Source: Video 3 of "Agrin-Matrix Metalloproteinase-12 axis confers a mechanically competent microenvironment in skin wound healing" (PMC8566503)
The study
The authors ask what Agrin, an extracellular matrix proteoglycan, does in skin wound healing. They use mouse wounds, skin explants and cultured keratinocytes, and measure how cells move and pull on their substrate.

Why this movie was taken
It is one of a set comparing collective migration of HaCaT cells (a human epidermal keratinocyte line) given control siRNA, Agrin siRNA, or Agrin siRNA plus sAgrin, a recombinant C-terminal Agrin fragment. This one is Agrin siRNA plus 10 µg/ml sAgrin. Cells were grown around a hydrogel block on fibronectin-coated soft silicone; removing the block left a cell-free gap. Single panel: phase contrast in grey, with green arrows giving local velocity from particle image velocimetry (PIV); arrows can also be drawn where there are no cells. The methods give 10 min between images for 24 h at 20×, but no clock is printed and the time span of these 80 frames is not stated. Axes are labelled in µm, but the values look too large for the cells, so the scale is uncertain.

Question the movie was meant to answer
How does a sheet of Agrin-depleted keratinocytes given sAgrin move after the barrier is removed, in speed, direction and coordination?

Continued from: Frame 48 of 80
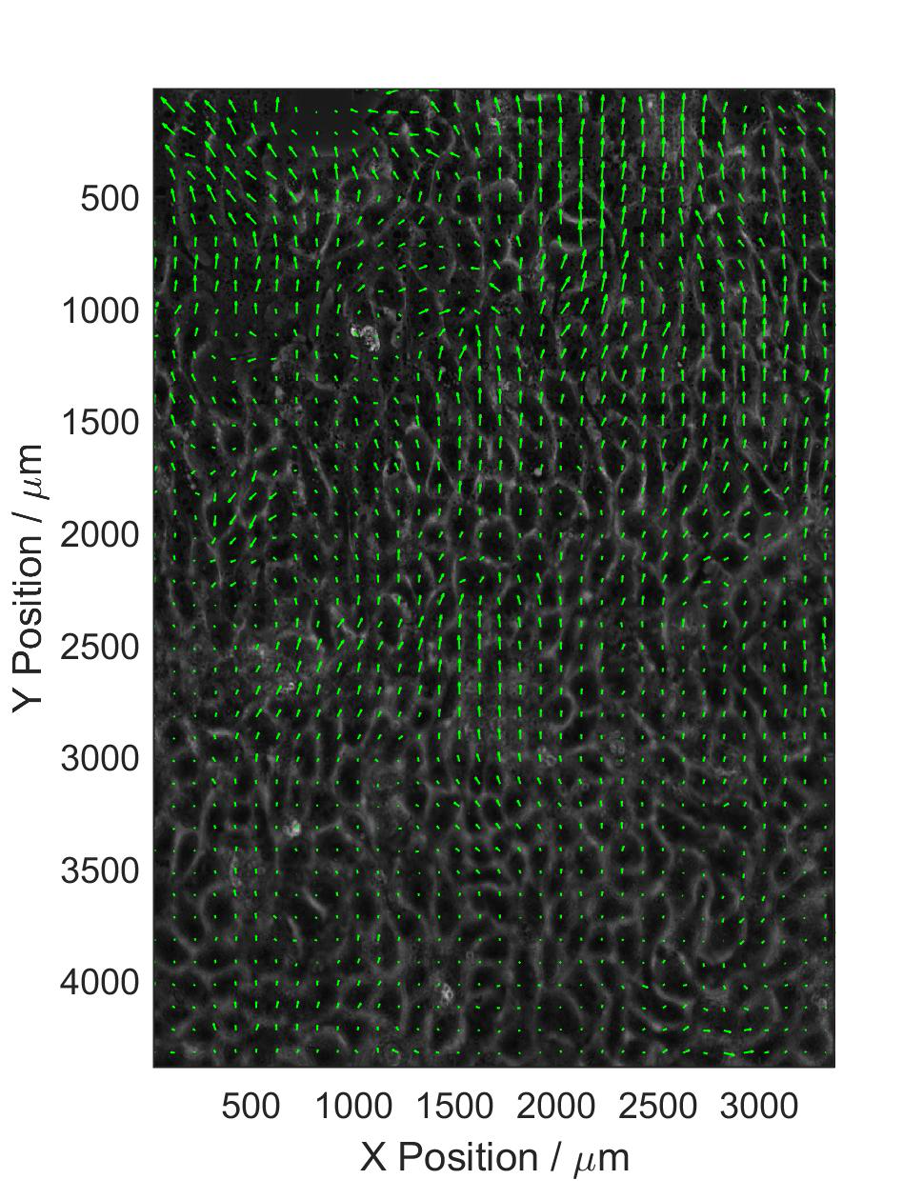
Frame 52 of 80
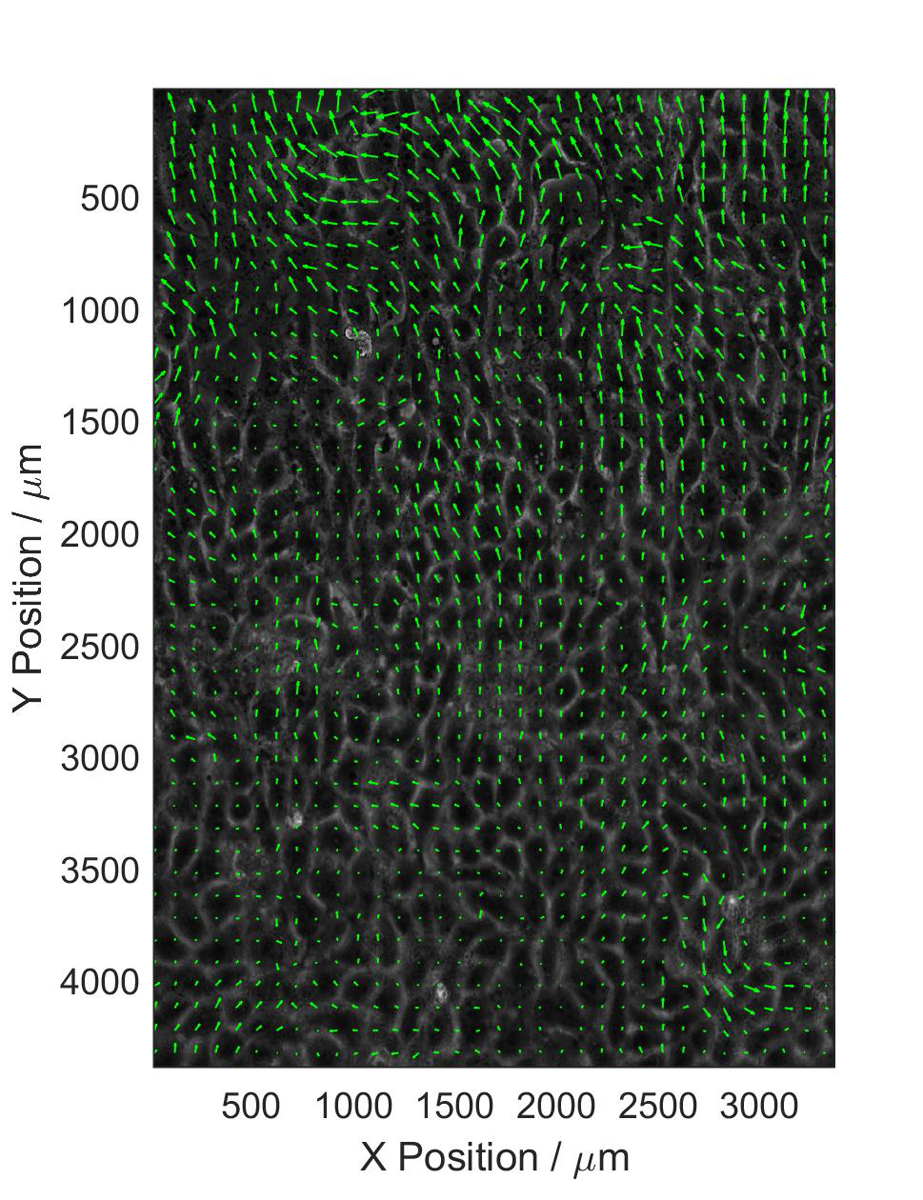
The sheet has filled the visible part of the hollow, and much of its front now swings toward that side. Cell outlines occupy the formerly empty rim, while the central stream turns progressively from straight ahead to oblique, becoming almost sideways beside the filled area. The bright-edged cell moves mainly forward with a smaller sideways shift, so the turn is partly real but exaggerated by PIV. Border cells probably pull neighbours through junctions toward the last open space.

On the left, behind the hollow, a patch of tissue slips backward by roughly a third of a cell width. The refractile cell at its edge also jumps back briefly, so it gains nothing over the interval, while cells to its right keep advancing. This local recoil suggests that tension there dropped, perhaps as an adhesion or junction gave way or a nearby cell divided; neither is certain. Filling therefore probably came from spreading at the front and inflow from the bulge side, with shear beside the recoiling cells. The disordered patch near the rim soon realigned, but sideways flow now appears behind the bright-edged cell.

Mid-depth flow weakens and deep cells creep at about a quarter of the front's pace or less. A forward burst deep on the right fades at once; a refractile body then appears there, perhaps a rounding cell or debris, making the surrounding vectors unreliable.

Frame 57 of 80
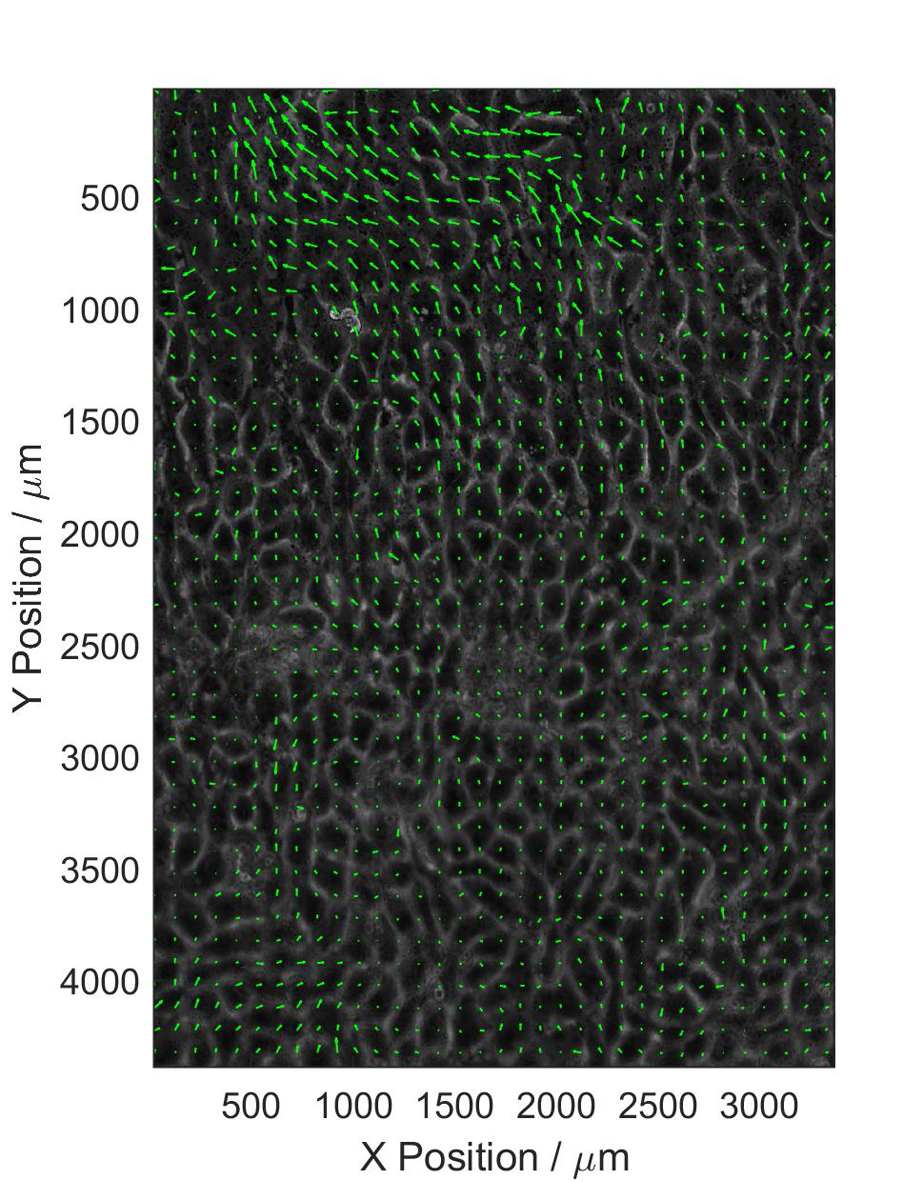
The sheet is losing its broad forward drive, and vectors increasingly pick out one diagonal stream toward the filled hollow. All front regions slow. Right-flank cells, which had flowed strongly forward, nearly stop by the end, whereas the left edge still creeps forward about as fast as the stream. With most of the margin beyond the field, it is unclear whether these regions have lost free space, met other cells or become crowded.

The stream first spread backward past the refractile cell behind the filled hollow, then shrank toward the front. That cell has resumed a modest advance, first forward and then slightly sideways, so its earlier setback was temporary. Neighbours probably drew it along through junctions, although its path is straighter than the vectors beside it. The bright-edged cell moves only slightly farther, still mainly forward, so stretching near the front has weakened.

Mid-depth flow dwindles to short vectors, and deep refractile cells shift very little. Sideways vectors appear late in the deep left without matching landmark movement, so they are weak evidence of migration.

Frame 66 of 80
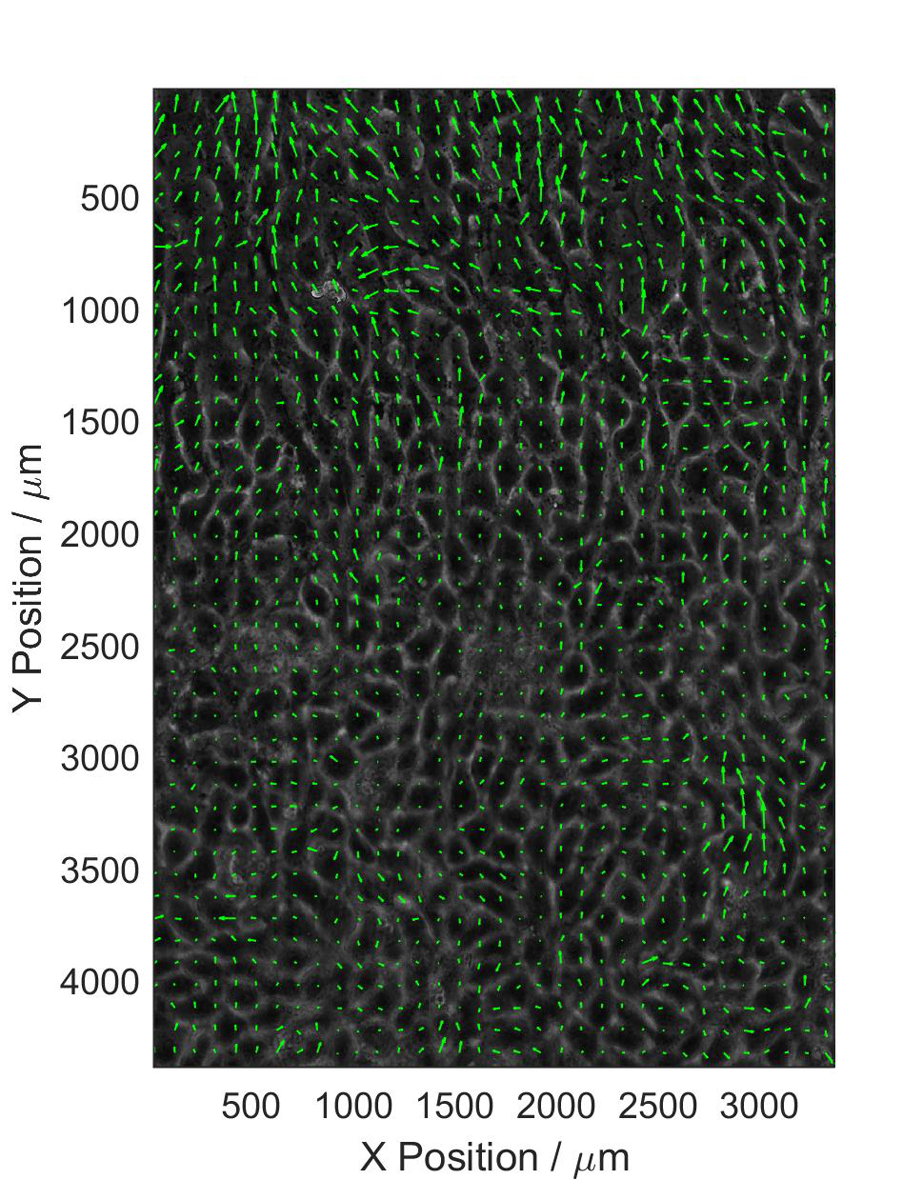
The sheet keeps slowing, although a brief, weak rebound passes through its front. Cells in the centre and right, which had nearly stopped, move forward again for a few frames as the diagonal flow broadens toward them, then slow once more. By the end, front cells cover less ground per frame than at the start of the interval. The arrows stay long because they are rescaled as the cells slow, so the parallel forward stream drawn on the left flank is a weak one. The refractile cell behind the filled hollow moves forward and a little over half as far sideways, confirming some real oblique transport.

Neighbours no longer share one direction: between the two flanks, vectors range from forward to sideways. On the right, a body by a broad, round cell advances only about a third as far as that refractile cell, and flow behind it points outward. Shear or crowding may be dividing the tissue; changing cell shape may also disturb PIV.

Recruitment of the rear remains weak. A mid-depth column strengthens and fades, a forward patch deep on the right persists longer, but deep-left refractile cells barely move.

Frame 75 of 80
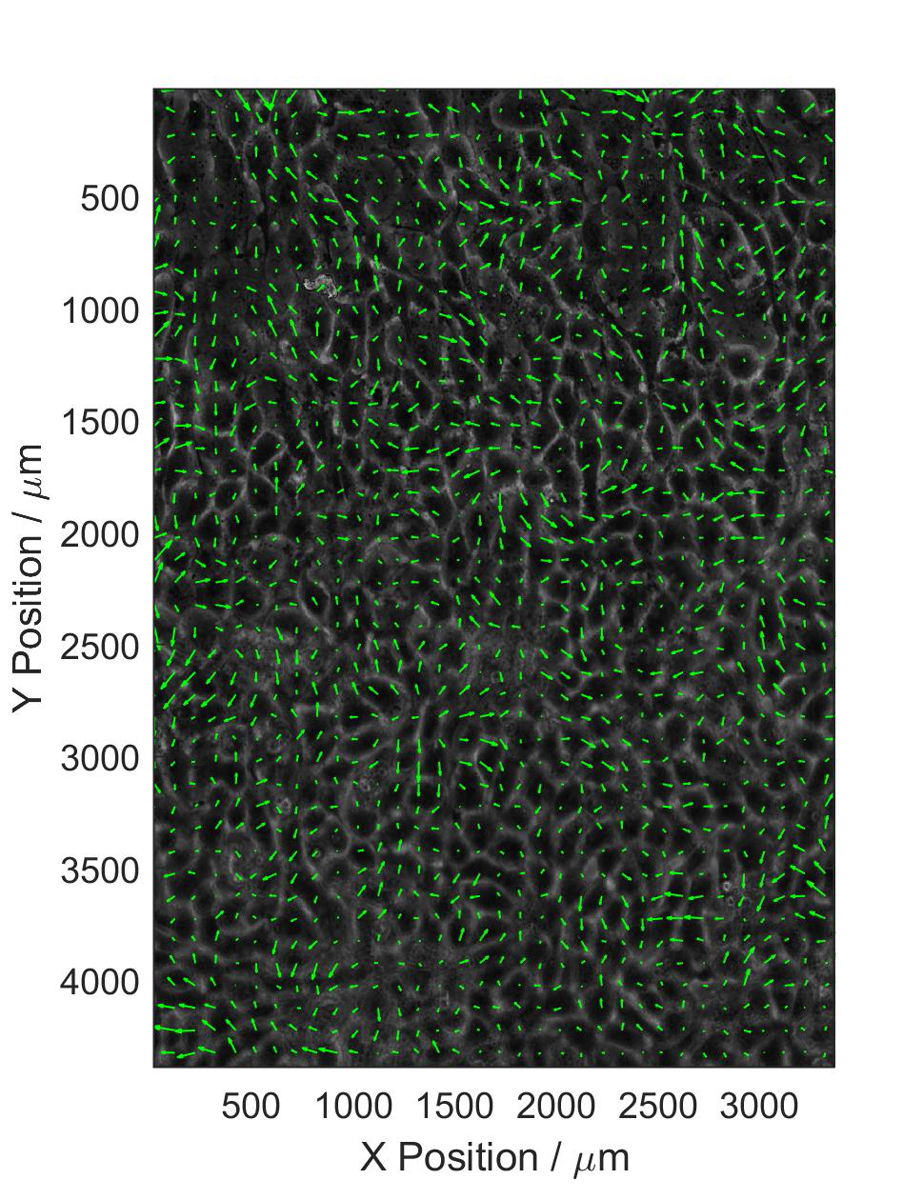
The sheet has almost come to rest. The left flank keeps a faint forward creep longest, then loses it, and the centre and right hardly shift. The refractile cell behind the filled hollow, which recently moved both forward and sideways, now slips only slightly sideways over the whole interval, so the slowing is real. Cells have probably lost free space to move into, with crowding or contact with cells beyond the field blocking polarised protrusion, but neither is visible.

The arrows suggest revived columns, then neighbours pointing forward, sideways or even backward. They are rescaled as motion falls, so these patterns now represent shifts of a few hundredths of a cell width in most of the sheet, where small jiggling and tracking noise dominate. The sudden, widespread disorder of the last arrow field has no counterpart in the cells, whose outlines keep their places and neighbours up to this frame. It should not be read as cells abruptly losing a shared direction.

The rear has not been recruited, and landmarks there are nearly still. Front cells keep long outlines, so the tissue has not visibly relaxed.

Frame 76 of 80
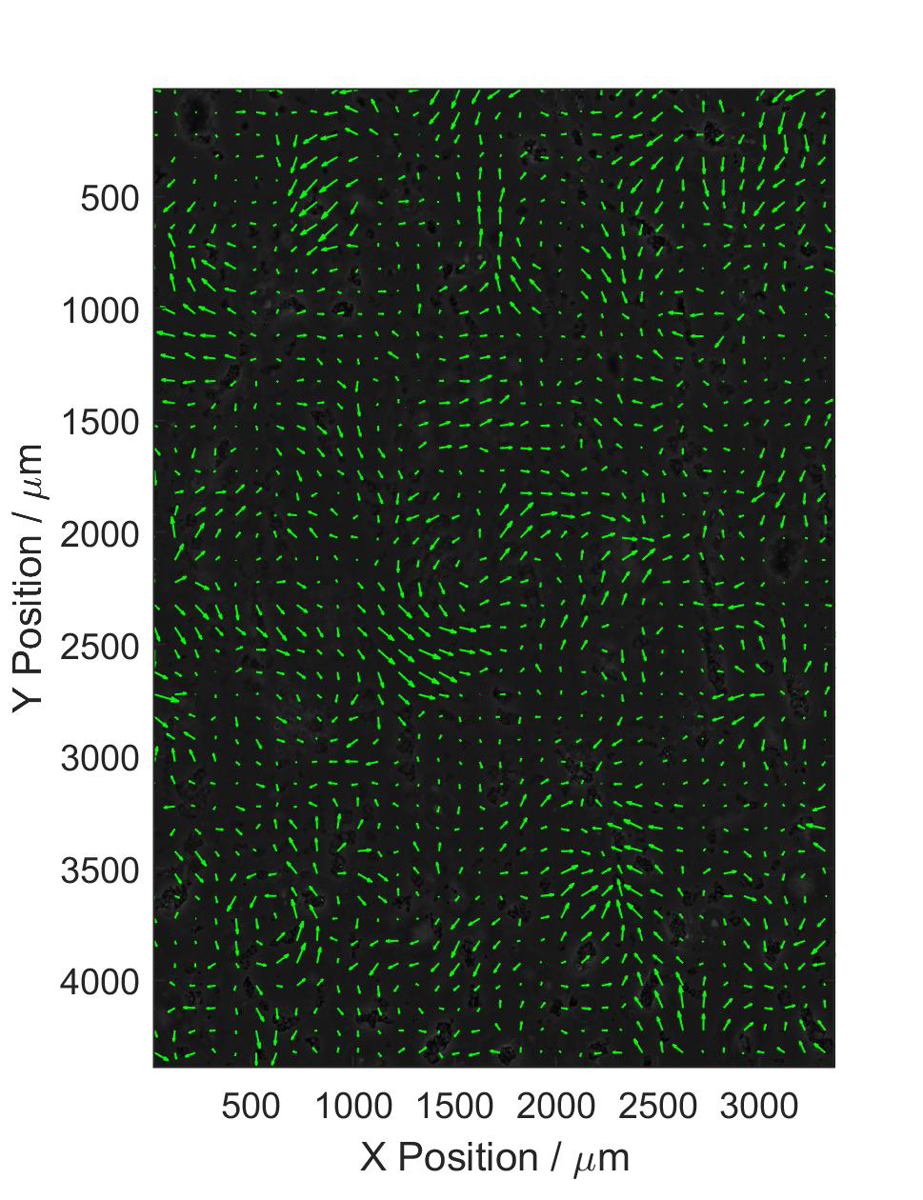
The HaCaT sheet is gone: within one frame interval its cell outlines vanish from front to rear, leaving dark background with scattered faint clumps. Cells leaving by migration, retraction or spontaneous death would be expected to leave torn edges, gaps or rounding cells, and none came first. Three dark bodies that lay in the gap before the sheet covered them are visible again at their old positions. The field and roughly the focal plane are therefore unchanged, so the cells have really left. The likeliest explanation is that the experimenters stripped the sheet chemically to image the soft silicone relaxed, because traction measurements commonly compare tensed substrate with substrate freed of cells [PMC8248623]. The clumps are probably cell remnants or debris.

The swirling and converging vectors therefore report no migration; smoothing of poorly matched texture can make them look coordinated. The arrows on each image describe movement to the next one, so the disordered field drawn at frame 75 compared an intact sheet with a cell-free surface and says nothing about coordination. The sheet's response to sAgrin should be read only from steps between frames that both contain cells. The slowing of the landmark behind the filled hollow still stands.

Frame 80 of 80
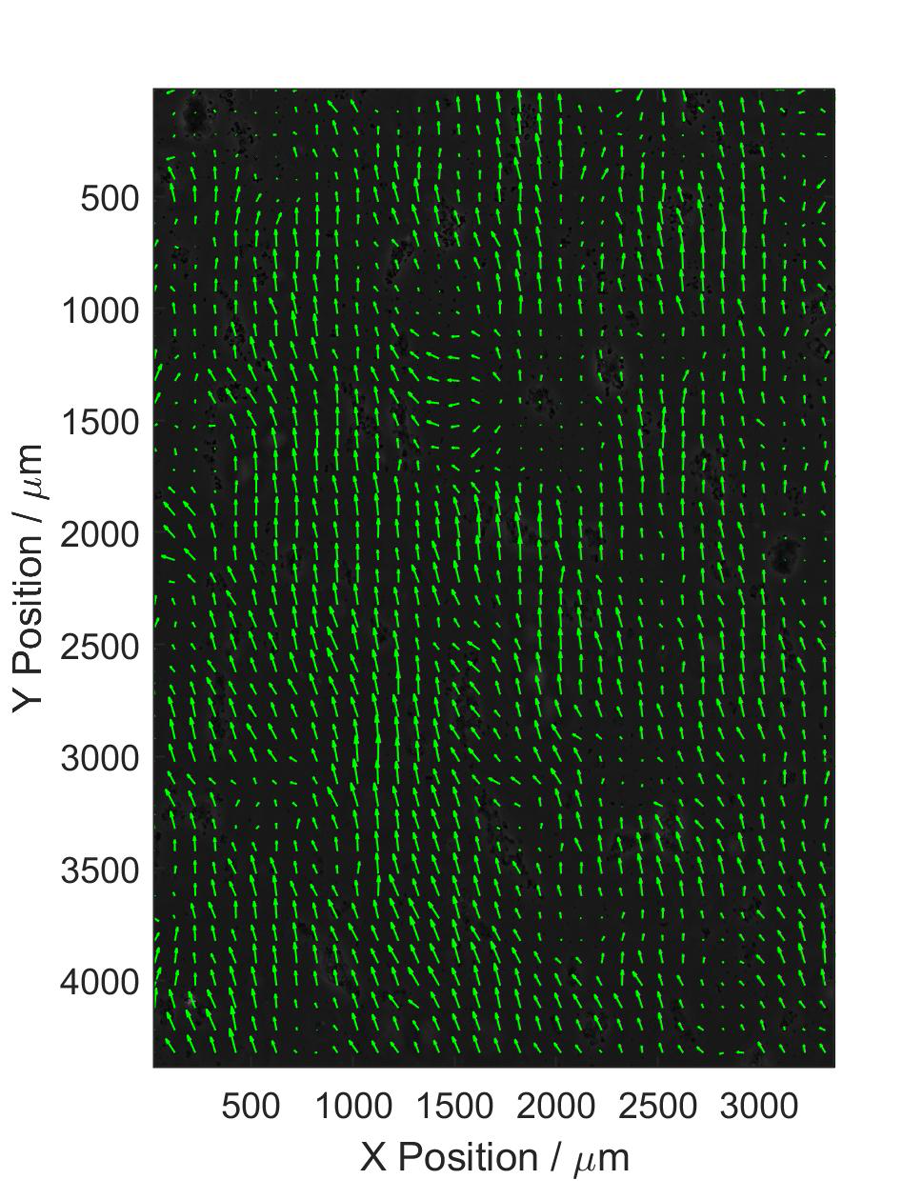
The HaCaT sheet does not return, so nothing in this interval reports migration. The remaining clumps differ in position and shape from one frame to the next, while the two large dark bodies known from the early gap keep their places. Those bodies were hidden while cells lay over them, so they belong to the substrate and are not dirt in the optics. The rounded refractile bodies that the margin had met do not reappear, which fits their having been taken up by the sheet and lost with it. Attached remnants would have stayed put, so the moving clumps are more likely debris drifting in the medium. Because fixed bodies remain recognisable where they were, removal of the cells is a better explanation than a stage shift or a raised focal plane.

PIV vectors are short and disordered at first, then suddenly become parallel across almost the whole field, with little motion at the fixed bodies. Without cells to pull on one another, this probably reflects fluid flow or poorly matched background, not recovered coordination. The interpretable response therefore remains early directed, rearward-spreading recruitment, patchy realignment, then slowing.

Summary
HaCaT cells moved as a connected epithelium into the cell-free gap. Border cells probably spread and pulled on fibronectin, passing tension through junctions to followers. No clock is shown; at the stated 10 min per image, 75 frames with cells would span about 12 h.

Motion began strongest in the band behind the edge. Frontal speed rose about threefold by frames 18–28, and recruitment spread to the deep centre and right by about frames 15–22 and the deep left by about frame 30. Flanks, a central bulge and a hollow formed, while local misalignment arose and repaired within a few frames. Cells filled the visible hollow by frame 52, while a left patch behind it briefly recoiled (frames 47–51). Forward drive then declined almost continuously, with only a weak rebound around frames 58–61, and the sheet was nearly still by frame 75. Arrows are rescaled as cells slow, so late long arrows overstate motion.

At frame 76 the sheet vanished. Dark bodies seen in the early gap, later hidden by the sheet, reappear in the same places. They are therefore attached to the substrate, which argues against a stage shift or large focus change and supports chemical removal of the cells. The disordered arrows at frame 75 compare an intact sheet with this empty surface and are not cell behaviour.

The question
The movie answers this partly. Agrin-depleted cells given sAgrin moved persistently into the gap. The refractile landmark behind the hollow kept nearly the same pace from frames 1 to 38, then averaged about half that to frame 52; movement of the deepest landmarks fell to about a third of its frames 28–38 pace. Direction was mainly forward, clearest at frame 28, with real oblique and sideways inflow while the hollow filled (frames 38–52). Coordination extended over many cell widths but was repeatedly interrupted; after about frame 66, displacements are too small to judge it. Absolute speed is unreliable because scale and interval are uncertain.

In the companion siRNA-only movie, the main margin advances a short way and then stalls, and cells pile up behind it except at one side. The control sheet crosses most of its field. The persistent advance here is therefore consistent with rescue by sAgrin, but each condition is one field, and repeated frames and unknown intervals prevent a direct speed comparison.

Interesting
First, the rear lost speed proportionally more than the front between frames 38 and 52. Recruitment may fade as front cells stretch without passing on enough pull. I am fairly sure of the slowing, not its cause. Traction and monolayer stress microscopy with an ERK activity reporter, in a wider field, could test this.

Second, streams diverged and realigned without a visible tear (frames 40–45). Junctions may both transmit pull and reset polarity. The realignment is moderately certain, though PIV exaggerates some turns. Partial α-catenin knockdown should slow or prevent it, and a lamellipodial actin reporter would show whether protrusions reorient first.

Third, the sheet treated obstacles in two ways. Dark bodies fixed to the substrate were covered and reappeared after the cells vanished, whereas rounded refractile bodies were still until touched and were then pushed or carried forward at the margin (clearest at frames 30–37). Weakly attached dead or rounded cells may be swept up by border cells, while firmly attached material is passed over. I am fairly sure of the carrying, less of what the bodies are. Confocal stacks with labelled membranes and seeded beads or dead cells could distinguish sweeping, covering and engulfment.

